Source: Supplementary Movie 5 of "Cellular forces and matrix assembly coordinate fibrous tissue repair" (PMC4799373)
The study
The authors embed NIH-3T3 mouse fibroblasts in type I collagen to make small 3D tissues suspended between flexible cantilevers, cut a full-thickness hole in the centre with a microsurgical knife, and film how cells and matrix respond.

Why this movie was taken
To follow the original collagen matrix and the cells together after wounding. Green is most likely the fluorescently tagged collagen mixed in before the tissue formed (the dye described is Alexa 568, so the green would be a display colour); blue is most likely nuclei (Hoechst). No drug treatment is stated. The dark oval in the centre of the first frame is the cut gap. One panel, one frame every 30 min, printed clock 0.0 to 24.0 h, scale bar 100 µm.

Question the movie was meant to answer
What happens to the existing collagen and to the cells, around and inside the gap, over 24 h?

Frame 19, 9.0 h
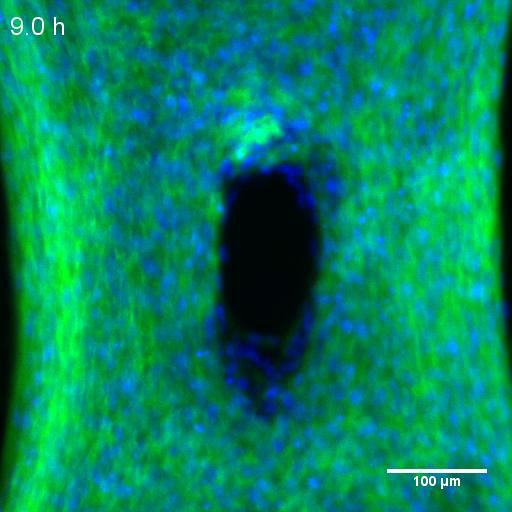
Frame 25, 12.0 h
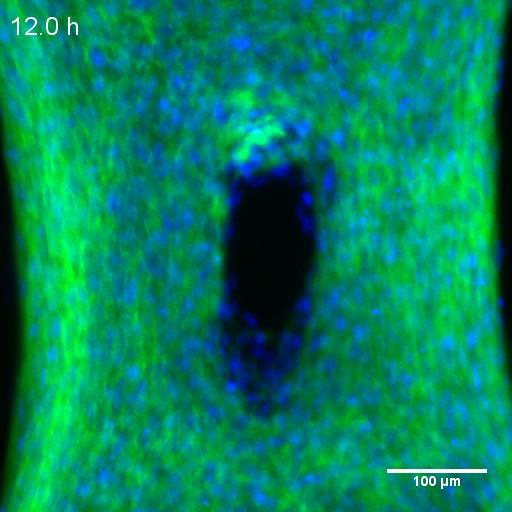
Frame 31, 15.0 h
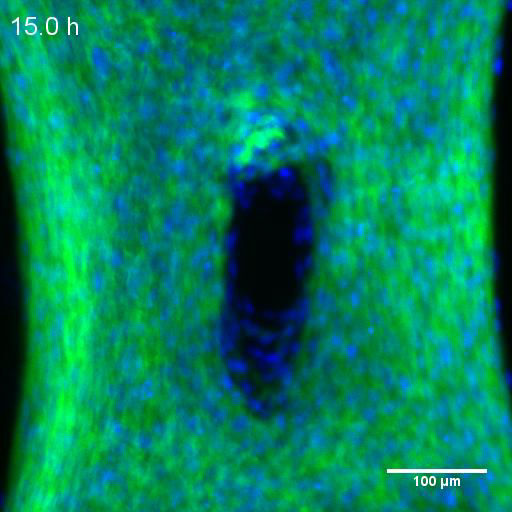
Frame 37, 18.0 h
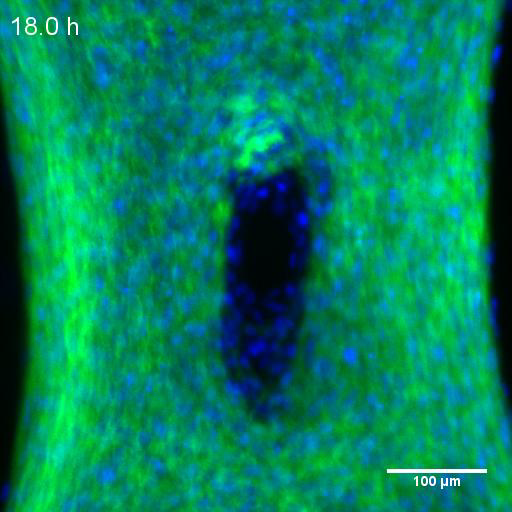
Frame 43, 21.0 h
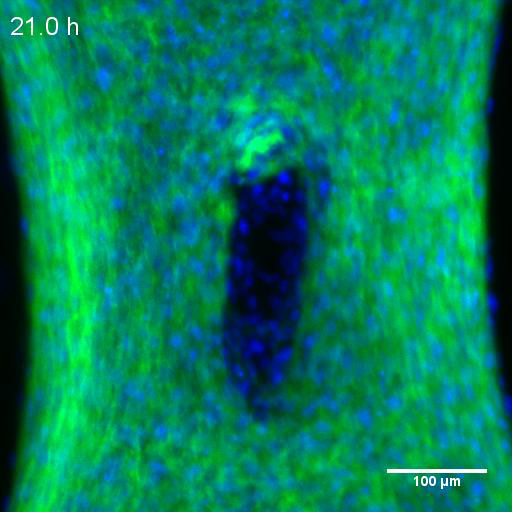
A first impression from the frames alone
The two wound boundaries change shape in opposite ways: the old-collagen void becomes more slit-like while the cell-free hole becomes rounder. Seen, using approximate sizes from the notes: the collagen void goes from about 260 x 115 µm to 225 x 70 µm, so its aspect ratio rises from about 2.3 to 3.2. The cell-free hole goes from about 1.9 (120 x 63 µm, 15 h) to about 1.5 (77 x 50 µm at 18 h, 45 x 30 µm at 21 h). Established: a tissue held at its ends contracts mainly across its tension axis, whereas a tensed or curvature-guided cell edge tends to round a hole. Inference: two mechanically distinct boundaries coexist. The matrix follows the uniaxial load of the whole tissue, and the cell edge follows local geometry or edge tension, so the new tissue may be partly isolated from the main stress axis.

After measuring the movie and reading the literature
Old-collagen hole narrows; cell-free hole keeps its shape
In one filmed wound in a strip of fibroblast tissue, the hole in the old collagen became more slit-like, while the cell-free hole inside it shrank with nearly constant proportions for most of the repair, because its two ends filled in more deeply than its sides.

When a wounded strip of fibroblast tissue heals, two edges can be followed: the border of the original, labelled collagen, and the edge of the space still free of cells. The first reader saw them change shape in opposite ways. Half of that holds, in the single movie (1 of 1) that labels collagen. No force was measured, no second collagen movie exists, and this tissue has no phase channel, so cause is inferred throughout.

The collagen border becomes more slit-like. Its length-to-width ratio rises from 2.2 to 3.1 over 24 h, in the same direction at 3 of 3 thresholds, but only from 2.05 to 2.28, unevenly, if dim leftover collagen at the lower end is excluded. Collagen texture beside the wound contracts about 15% across the tissue and stretches about 3% along it, as expected of a tissue held at its ends.

The cell-free hole does not steadily become rounder. After early smoothing it keeps a ratio near 1.95 (SD 0.06) from 2 to 16 h, at 4 of 4 settings, while losing about four fifths of its area. It then falls to about 1.7 at 18 h, also at all four settings; later values depend on the setting. At the physical edge, 0 of 4 other gap movies rounds progressively, though one is poorly segmented and the smallest holes scatter. In the one tissue imaged both ways, the phase edge stays at 1.8-2.0 while the noisier nuclear edge falls to about 1.65, so the late rounding may be mostly a nuclear-contour effect.

The two edges do diverge. Even filling of the whole collagen slit would give a ratio of 4.6 at 15 h; it is 1.97. Filling at 16.5 h is 107 and 34 px deep at the ends and 14-17 px at the sides. Against this, with the leftover collagen excluded the ratios nearly match at 16 h (2.06 and 1.93), although even filling would still predict about 2.9. The leftover strand probably favours the lower end, but the front passes it. Filling guided by end curvature is the best inferred cause. Stress isolation of the new tissue is untested.

The source paper already holds most of this: an ellipse maintained during closure, contraction then filling without collagen, and Fig. 4a, with a long collagen slit around a shorter cell hole and fibronectin at both ends in 2 of 2 open holes. Fig. 5d draws end-filling. Curvature-guided filling by fibroblasts is known from stiff pores. What remains is a time course from one tissue. A test needs several collagen-labelled tissues with a cell-body edge, clean cuts, and cuts made across the tension axis.

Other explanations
R1. Residual collagen shelf at the lower end (incomplete cut), about 25% as main cause of the divergence. For: a dim strand crosses the lower void from frame 1; the front reaches it near 7.5 h (front y 336, strand y 335); most end-filling is at that end (107 against 34 px); and excluding the shelf leaves the ratios close at 16 h. Against: the front passes the strand, from y 332 at 9 h to 256 at 21 h; Fig. 4a holes fill at both ends without an obvious shelf.
R2. Edge tension or purse string, about 10%. For: smooth ellipse, late fall of the nuclear ratio. Against: the paper reports no phospho-myosin ring at the gap edge (Supplementary Fig. 4 text); continuous rounding is absent for 14 h.
R3. Threshold or display artefact, about 5% for the divergence, higher for late rounding. Void elongation has one direction at 3 of 3 thresholds and the flat hole ratio holds at 4 of 4 settings; late rounding is setting-sensitive.
R4. New tissue isolated from the main stress axis (first reader's inference): untested; contour shape cannot decide it.
R5. Drift or focus, under 3%: unlikely to change one contour's ratio and not the other's.

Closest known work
PMC4799373 (source, opened): same system; Fig. 4a shows both boundaries and the text states an elliptical gap is maintained. What is left as new: only the time course of the two ratios, in one tissue.
PMC3764044 (nearest other, passages opened): fibroblasts and fibronectin fill scaffold pores like tensioned chords, favouring high curvature. Differs: stiff pore wall that does not contract.
PMC7817247 (passages opened): fibroblast wounds in fibrin-collagen, tangential migration, a void in the original matrix filled with fibronectin and collagen III. Differs: gives initial wound aspect ratio; no two-boundary comparison in the passages read.
PMC10017124 (passages opened): knife and laser wounds in the same microtissue model; no aspect-ratio analysis in the passages read.
PMC3350529 (abstract only): linear tension and curvature-controlled growth in rigid bone-cell pores.

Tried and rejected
Nuclear contour at several thresholds and smoothings, one scaled to tissue brightness. Even inset of the void: rejected as a model, predicts far larger ratios (its values near full closure are unreliable because the eroded shape becomes a thin line). Residual strand as full explanation: the front passes it. The first tracking script failed and was rewritten with a known-shift control. First s9 segmentation failed and the second is noisy, so s9 carries little weight. Movie files do not match their listed captions; identified by content.

